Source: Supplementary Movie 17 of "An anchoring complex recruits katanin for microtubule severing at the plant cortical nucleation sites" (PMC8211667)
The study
The authors image living Arabidopsis cells to ask what the proteins Msd1 (Msd1a, Msd1b) and Wdr8 do at sites on the cell cortex where new microtubules form, comparing wild type with mutants.

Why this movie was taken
It belongs to a set of three (16-18) on bundle-forming nucleation, where a new microtubule forms parallel to an existing mother microtubule. By the order in the text this one should be Msd1b-GFP, but its own caption was not available, so the tagged protein is inferred. Wild-type cotyledon pavement cell. Magenta: the GFP-tagged protein; green: microtubules (mCherry-TUB6). Single confocal view, clock printed from -40 s to 80 s, about 2 s per frame. The white scale bar is probably 2 µm, as in sister movies. In sister movies, open and closed arrowheads mark absence and presence of the tagged protein; yellow and white triangles mark microtubule plus and minus ends.

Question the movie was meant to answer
Is the tagged protein seen at a parallel nucleation site, and if so when, relative to the behaviour of the new microtubule?

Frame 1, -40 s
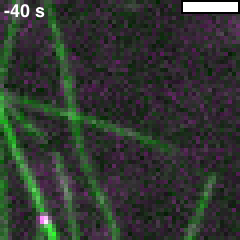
The outer cortex of this pavement cell carries a microtubule array with no centrosome, so new microtubules must start at sites scattered along the plasma membrane. In work on other plant cells, γ-tubulin ring complexes land mostly on the sides of existing microtubules and nucleate daughters that either branch off at about 40° or grow parallel to the mother and bundle with it. A daughter's minus end may stay held at that site or be released, often by katanin severing. In yeast and human cells, Msd1 and Wdr8 relatives help anchor minus ends at spindle poles and centrosomes, so the question here is whether the tagged protein, probably Msd1b, joins a parallel nucleation site, and whether it does so before, with or after the daughter's growth.

At -40 s the array is sparse, with several mCherry-TUB6 microtubules crossing at different angles. One dim microtubule crosses a steeper one and fades out in open cortex; its free end could be growing or shrinking, which a single frame cannot tell. It shows no distinct Msd1b spot above background. The protein is not absent from the cortex, though: one compact focus sits on the brightest microtubule, probably a bundle, and may mark another nucleation or minus-end site.

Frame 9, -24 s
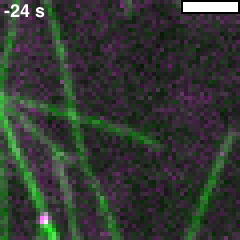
The array is already dynamic, but Msd1b has not joined any new site. Two microtubules lengthen by what is probably plus-end growth: the isolated one gains about 1.7 µm in 16 s (roughly 6 µm/min if the bar is 2 µm), and the short one beside the bright bundle advances steadily, reaches the upper end of a neighbouring microtubule by about -30 s and continues past it. Neither growing tip carries a distinct Msd1b spot, which argues against the protein tracking plus ends. That neighbour's upper end barely moves and may be a minus end.

The dim microtubule ending in open cortex holds its length until about -30 s, then loses roughly 0.5 µm; this could be the start of plus-end shrinkage or minus-end loss.

The Msd1b focus on the bright bundle persists without moving, as expected of a complex held at the cortex or on the lattice. No daughter can be resolved there, so its link to nucleation remains a guess.

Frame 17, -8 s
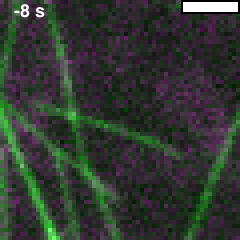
The existing Msd1b focus leaves the bright bundle. It holds until about -18 s, dims by -16 to -14 s and is gone by -10 s, while the microtubules there remain sharp. Dissociation is therefore more likely than a focus shift, though bleaching of a few molecules remains possible. No daughter visibly departs with it.

The microtubule ending in open cortex now shows its polarity. Its outer end regrows by nearly 1 µm, so it is probably a plus end, and the earlier loss was probably a brief shrinkage. After -14 s its other end withdraws from the bright bundle, as expected of a released minus end losing subunits; growth ahead and loss behind make it treadmill. No distinct Msd1b spot marks that retreating end.

The shorter microtubule meets the steeper one at a shallow angle by about -18 s, runs along it and begins to emerge beyond it. That overlap arises by encounter, not parallel nucleation. No new Msd1b focus has appeared yet.

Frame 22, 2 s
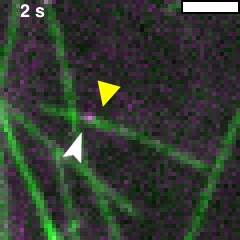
Msd1b joins a new site on the treadmilling microtubule, probably a γ-tubulin ring complex that has just docked on its side and begun to nucleate; γ-tubulin is not labelled here. Msd1b leaves only a faint trace at -4 s, then forms a compact focus by -2 s, about 0.6 µm from the crossing with the steeper microtubule. It stays in place through 2 s, as expected of a held complex rather than one riding a tip.

The daughter starts at almost the same moment. Extra mCherry-TUB6 signal reaches about 0.3 µm ahead of the focus by 0 s and grows at 2 s, when the authors first mark a plus end there, pointing the same way as the mother's growing end. Msd1b's lead over the detectable daughter is therefore only about 2 to 4 s at most, even counting from the faint trace, and may be nil.

The mother's plus end meanwhile grows about 1 µm and nears the neighbouring microtubule, the one that grew in isolation earlier, so the site formed while the mother was still elongating. Another microtubule emerges beside the bright bundle, about 1 µm from the focus lost there. Its origin may lie outside the field, and it carries at most a faint, passing Msd1b signal at its base.

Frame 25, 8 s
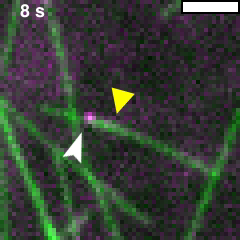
The daughter now elongates along its mother while Msd1b stays at the place where it began, as expected if the protein sits at the daughter's minus end. The mCherry-TUB6 signal becomes stronger along a lengthening stretch ahead of the focus but stays weak between the focus and the crossing, which fits two microtubules on one side of the site and only the mother on the other. The authors' plus-end mark advances about 0.55 µm in 6 s, or 5 to 6 µm/min, close to the rate of the shorter microtubule still growing below.

The Msd1b focus does not move and looks somewhat brighter and broader by 6 to 8 s, so more copies may be joining after growth starts, although noise could account for part of this. Its persistence fits a role in holding the minus end, but does not prove one.

The mother's plus end reaches the neighbouring microtubule by about 4 to 6 s, and its trailing end barely retreats.

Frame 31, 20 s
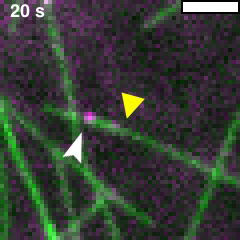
The daughter's plus end stalls and then shortens briefly while Msd1b stays at its origin. The authors' mark advances until 12 s, slips back at 14 s and holds through 18 s, but the stretch of extra mCherry-TUB6 signal stops lengthening from about 8 to 10 s and draws back about 0.3 µm between 14 and 20 s. The loss builds over several frames, so it is more likely true depolymerization at the plus end than a pause, although the overlap with the mother makes the tip hard to place.

The Msd1b focus does not move and is broader and brighter from about 14 s, which strengthens the earlier suggestion that more copies join after nucleation. It persists whether the tip grows or shrinks, as expected of a protein at a held minus end rather than one coupled to plus-end growth. No gap opens at the site, so the daughter shows no sign of release.

The mother's plus end crosses the neighbouring microtubule and grows nearly 1 µm beyond it, so the daughter's setback is not shared by its mother. A second Msd1b focus brightens on the steep microtubule where it leaves the field, so this site is not the only one occupied.

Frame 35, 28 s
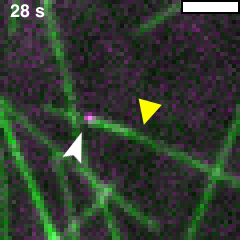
The daughter is rescued and grows steadily again while its origin stays put, so the brief shortening did not become catastrophe, the switch to sustained shrinkage. The authors' plus-end mark advances at every time point, about 0.65 µm in 8 s or roughly 5 µm/min. The stretch of stronger mCherry-TUB6 signal ahead of the Msd1b focus recovers its former length by about 24 s and then extends beyond it along the mother.

Msd1b remains at the origin through shortening and regrowth, so its presence does not follow the plus end's state. The focus looks smaller and dimmer at 28 s, but one frame cannot separate loss of copies from noise or bleaching. The daughter's minus end shows no retreat and no gap opens beside the focus, which fits continued attachment, probably to the nucleating complex. The other Msd1b focus, at the far end of the steep microtubule, is strongest at 22 to 24 s and is lost by 28 s, so these sites turn over.

The mother's trailing end also hardly moves. The shorter microtubule below nearly stops growing, even as the daughter speeds up, so each plus end appears to switch state independently.

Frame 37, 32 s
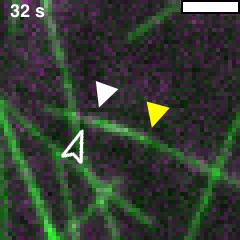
Msd1b leaves the daughter's origin. Its focus keeps weakening over several frames, narrowing by 30 s and leaving only a faint trace at 32 s, about 34 s after it first became distinct, so the smaller focus at 28 s was probably the start of this loss. The gradual decline fits copies dissociating one after another. The microtubules stay sharp, so a focus shift is unlikely, but bleaching of a few molecules cannot be excluded.

At 32 s the authors mark the daughter's minus end for the first time, very close to the former focus. The daughter's brighter stretch still begins at or within about 0.15 µm of that site, so no clear retreat has yet opened and the mother runs underneath; release needs later movement to confirm it. In other work the Msd1-Wdr8 complex both tethers daughter minus ends and recruits katanin, which then cuts the daughter free (PMC10095862). That would fit Msd1b leaving at about the time of release, but katanin is not labelled here.

The daughter's plus end meanwhile advances about 0.3 µm, near 5 µm/min, so its growth does not require Msd1b at the other end.

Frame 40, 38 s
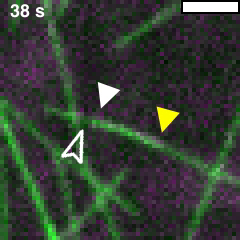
The daughter begins to behave as a released microtubule, with its plus end still growing and its minus end starting to pull away from the nucleation site. The last trace of Msd1b there is gone by 34 s and does not return, so its loss is lasting. The mCherry-TUB6 signal between the steep crossing and the daughter thins by 36 to 38 s, leaving a gap of about 0.3 µm, while the authors' minus-end mark shifts less than 0.1 µm. This makes release more likely, but the retreat is still small. The dim mother should still span the gap, though local loss or cutting of the mother cannot be excluded.

The daughter's plus end advances about 0.4 µm in 6 s, near 4 µm/min, so growth continues without Msd1b at the other end.

The shorter microtubule below switches from near-pause to shrinkage, losing about 0.6 µm. The microtubule that emerged beside the bright bundle and now crosses it gains a similar length, as does a second isolated microtubule that has been growing in from the field's upper edge. Depolymerization is therefore local to individual ends, not a change across the array.

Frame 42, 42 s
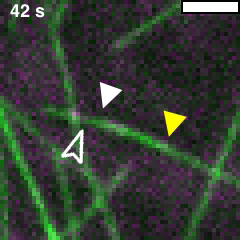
The daughter now treadmills slowly as a free microtubule, gaining about 0.3 µm at its plus end (near 4 µm/min) while its minus end creeps away from the origin. The authors' minus-end mark moves only about 0.07 µm, but the stronger mCherry-TUB6 stretch also begins slightly farther from the steep crossing. Dim signal spans the gap again, as expected of the mother alone, so a break in the mother now seems unlikely.

Msd1b stays absent from the daughter's origin. A small spot appears instead at the steep crossing, behind the daughter, at 40 and 42 s. It may be a separate complex docking on the lattice, but two frames near the noise cannot establish that.

The shorter microtubule below collapses: its free stretch beyond the crossing, over 1 µm, is lost largely by 40 s. That rate, tens of µm/min, fits plus-end catastrophe and contrasts with the daughter's slow minus-end loss.

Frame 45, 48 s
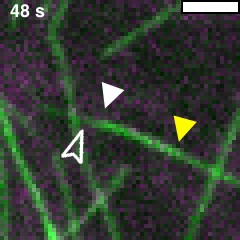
The daughter keeps growing much faster than it loses subunits, so it lengthens as it treadmills along its mother. The authors' plus-end mark advances about 0.4 µm in 6 s, again near 4 µm/min, while the minus-end mark moves only about 0.08 µm, under 1 µm/min. Msd1b does not return to the origin or follow the retreating minus end, which suggests that it had been held at the nucleation site, or was lost along with its complex, rather than staying on the freed end.

The mother's own trailing stretch behind the steep crossing, about 1 µm long and steady until 46 s, starts to disappear by 48 s. It fades along most of its length at once, too fast for the slow minus-end loss seen before, so the mother may have been cut at the crossing. The small Msd1b spot there fades by 44 to 46 s and is gone by 48 s, so it was at most a transient visit and may have been noise.

The shorter microtubule continues its catastrophe without rescue: its stretch between the neighbouring microtubule and the bright bundle thins by 46 s and is nearly gone by 48 s. The isolated microtubule meanwhile gains about 0.65 µm, so tubulin assembly continues nearby.

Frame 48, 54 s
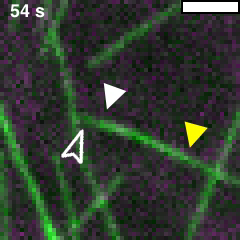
The released daughter keeps treadmilling in the mother's direction, and its polymerizing plus end still far outpaces minus-end loss. The authors' plus-end mark advances at every step, about 0.45 µm in 6 s (4 to 5 µm/min), and their minus-end mark shifts only about 0.08 µm, so the daughter lengthens from roughly 2.9 to 3.3 µm. Msd1b has now been absent from the origin for 20 s or more, with no distinct focus on the freed end. Sustained growth without it strengthens the view that the plus end does not need Msd1b at the other end.

The mother loses the rest of its trailing stretch behind the steep crossing by 50 s, about 1 µm within 4 s, and now begins at or near that crossing. The dim mother still spans the gap from there to the daughter. Such rapid loss resembles depolymerization from a fresh plus end: in other Arabidopsis cells katanin cuts microtubules at crossovers and the lagging half largely disappears (PMC10095862). Katanin is not labelled here, so this is an inference.

Elsewhere, the isolated microtubule gains about 0.55 µm, while the free end of the short microtubule crossing the steeper one below draws back about 0.3 µm. Microtubule ends therefore continue to behave independently.

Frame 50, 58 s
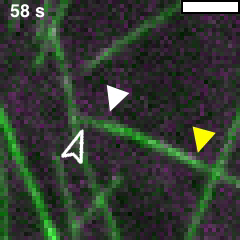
The daughter's minus end now loses subunits faster, though its plus end still grows more quickly, so the daughter continues to lengthen as it treadmills. The authors' minus-end mark moves about 0.12 µm in 4 s, or nearly 2 µm/min against roughly 0.8 µm/min before, and the stronger mCherry-TUB6 stretch also starts farther from the origin. This could be the usual fluctuation of an uncapped end, and the step is still close to one pixel. The plus-end mark advances about 0.33 µm (5 µm/min), so the daughter reaches about 3.5 µm and nears the neighbouring microtubule its mother already crossed.

Msd1b forms no focus at the origin or on either daughter end, so faster minus-end loss does not recruit it back.

Near the top of the steep microtubule, a short microtubule extends about 0.4 µm into open cortex. It could be a branched daughter, but it may equally be the microtubule crossing there from the other side; no distinct Msd1b focus marks a nucleation site.

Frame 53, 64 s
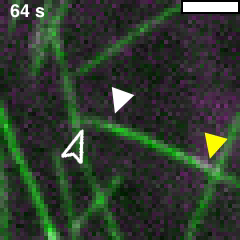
The daughter continues to treadmill and lengthen, and its plus end now almost reaches the neighbouring microtubule that its mother crossed earlier. The authors' plus-end mark advances at every step, about 0.5 µm in 6 s (5 µm/min), while their minus-end mark moves about 0.19 µm, or nearly 2 µm/min. The faster minus-end loss noted at 58 s is therefore sustained rather than a single-pixel jump. Growth still wins, bringing the daughter to about 3.8 µm, and only the dim mother remains across the origin.

Msd1b does not return to the origin or form a focus on the retreating end. Faint signal overlies the daughter near its plus end at 64 s, but diffuse signal, perhaps from passing cytoplasm, has also appeared nearby, so this one frame is not evidence of tip binding.

Elsewhere, the isolated microtubule grows until it nearly meets the steep one, and the short microtubule near the top gains another 0.4 µm or so.

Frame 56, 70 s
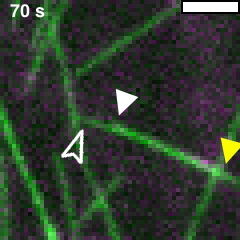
The daughter's plus end reaches and begins to cross the neighbouring microtubule, so this encounter causes neither pause nor catastrophe. The authors' plus-end mark advances at every step, about 0.6 µm in 6 s (6 µm/min), while the minus-end mark retreats about 0.16 µm. The treadmilling daughter is now roughly 4.2 µm long, and Msd1b stays absent from its origin and minus end.

The Msd1b signal first seen at 64 s now looks real: it persists and sharpens into a small focus on the bundle, just short of the crossing. It stays fixed while the plus end moves past, which argues against tip tracking and suggests a new complex docking on the lattice. mCherry-TUB6 brightens just ahead of it by 70 s, but the daughter's arrival at the crossing could explain this without a new nucleation.

The isolated microtubule stalls beside the steep one, perhaps through contact, while the short microtubule near the top grows about 0.7 µm.

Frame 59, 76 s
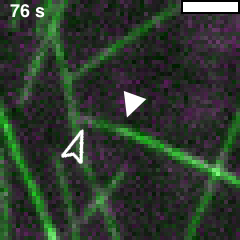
The daughter carries its growth past the neighbouring microtubule, still treadmilling along its mother. mCherry-TUB6 becomes strong beyond the crossing by 74 to 76 s, while the authors' plus-end mark advances about 0.2 µm by 72 s and then leaves the field, so length can no longer be followed. Their minus-end mark retreats at every step, about 0.3 µm in 6 s or 3 µm/min, the fastest loss so far, as expected of an end that is neither capped nor held.

The second Msd1b focus, near that crossing, dims from 72 s and is barely distinct by 76 s, after roughly 10 s. No separate daughter can be resolved there, so it was probably a docking that did not nucleate, although the bundle could hide one. Faint signal behind the minus end, near the steep crossing, is too close to noise to count as return to the origin.

The isolated microtubule now closes its gap to the steep one by about 74 s, so its earlier stall probably preceded contact.

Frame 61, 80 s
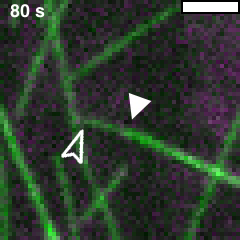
The released daughter keeps losing subunits from its minus end, and its former origin carries only the dim mother. The authors' minus-end mark retreats another 0.2 µm or so in 4 s, holding near 3 µm/min, for a total of roughly 1.2 µm since release. That displacement settles the question left open at 32 s: the minus end really was freed. The bundle remains strong beyond the neighbouring microtubule, so nothing suggests that the plus end, now out of view, has collapsed.

Msd1b stays absent from the origin and retreating end, and the faint signals behind that end and near the far crossing do not persist as foci. Across the movie, Msd1b appears together with the daughter or within a few seconds before it, stays through growth, brief shortening and regrowth, and leaves at about the time of release. This fits minus-end anchoring at a nucleation site, but one event cannot show that Msd1b loss causes release. Other work reports that daughters detach without katanin when the Msd1-Wdr8 complex is missing, and that katanin needs the complex to reach these sites (PMC10095862).

The short microtubule near the top grows about 0.45 µm more.

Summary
In this cortex without a centrosome, new microtubules start at sites scattered along existing ones. From other work, these sites probably contain γ-tubulin ring complexes, which are not labelled here. Before 0 s the mother regrew at its plus end, while its minus end left the bright bundle and retreated. The tagged protein, probably Msd1b, formed a focus on the mother's side by -2 s. A daughter was detectable by 0 s and grew in the mother's direction at about 4 to 6 µm/min, except that it stalled from about 8 to 10 s and lost about 0.3 µm between 14 and 20 s before regrowing. Msd1b stayed fixed at the daughter's origin throughout, then faded from about 28 s and was gone by 34 s as the minus end was being released.

The freed daughter then treadmilled along its mother. Its plus end crossed a neighbouring microtubule at about 70 s and left view after 72 s, while its minus end had moved roughly 1.2 µm by 80 s. The mother's own trailing stretch vanished between 46 and 50 s. Other ends grew, stalled or collapsed independently, so dynamics were set locally.

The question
Yes: the tagged protein joins this parallel nucleation site. It is faint at -4 s and distinct by -2 s, while the daughter is detectable by 0 s and marked by the authors from 2 s, so the protein arrives with the daughter or a few seconds before it. It remains at the origin while the plus end grows or shortens (8 and 20 s frames), is a faint trace at 32 s and is absent at 38, 58 and 80 s as the minus end withdraws.

The movie answers presence and departure clearly for one event, but arrival only partly, because a very short daughter would be hidden against its mother. Loss and release coincide within a few seconds, so their order is unresolved. Anchoring is a reasonable inference, supported by mutant work reviewed elsewhere (PMC10095862) but not proven here, and Msd1b's identity is inferred from movie order.

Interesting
1. The daughter's minus-end loss accelerates from under 1 µm/min at 42 to 54 s to about 3 µm/min after 70 s. It may lose a residual stabilizer, such as SPIRAL2, which binds and stabilizes plant minus ends (PMC10980340). The change is fairly certain, the cause a guess. Imaging SPIRAL2 across many releases, and in its mutant, would test this.

2. Msd1b foci without resolved daughters sat on the bright bundle until about -14 s, on the steep microtubule at the field's edge at about 14 to 26 s, and near the far crossing at about 64 to 74 s. They could be complexes that dock without nucleating, though bundles and the field edge may hide daughters. Moderate confidence; imaging Msd1b with a γ-tubulin complex subunit would test this.

3. The mother's trailing stretch behind the steep crossing, about 1 µm long and steady for over 40 s, disappears between 46 and 50 s, and the mother's end stays near that crossing afterwards. Katanin may have cut the mother there, since it severs at crossovers and the lagging half then shrinks from its new plus end (PMC10095862). The loss is clear; the mechanism is uncertain. Katanin imaging and mutants would test it.

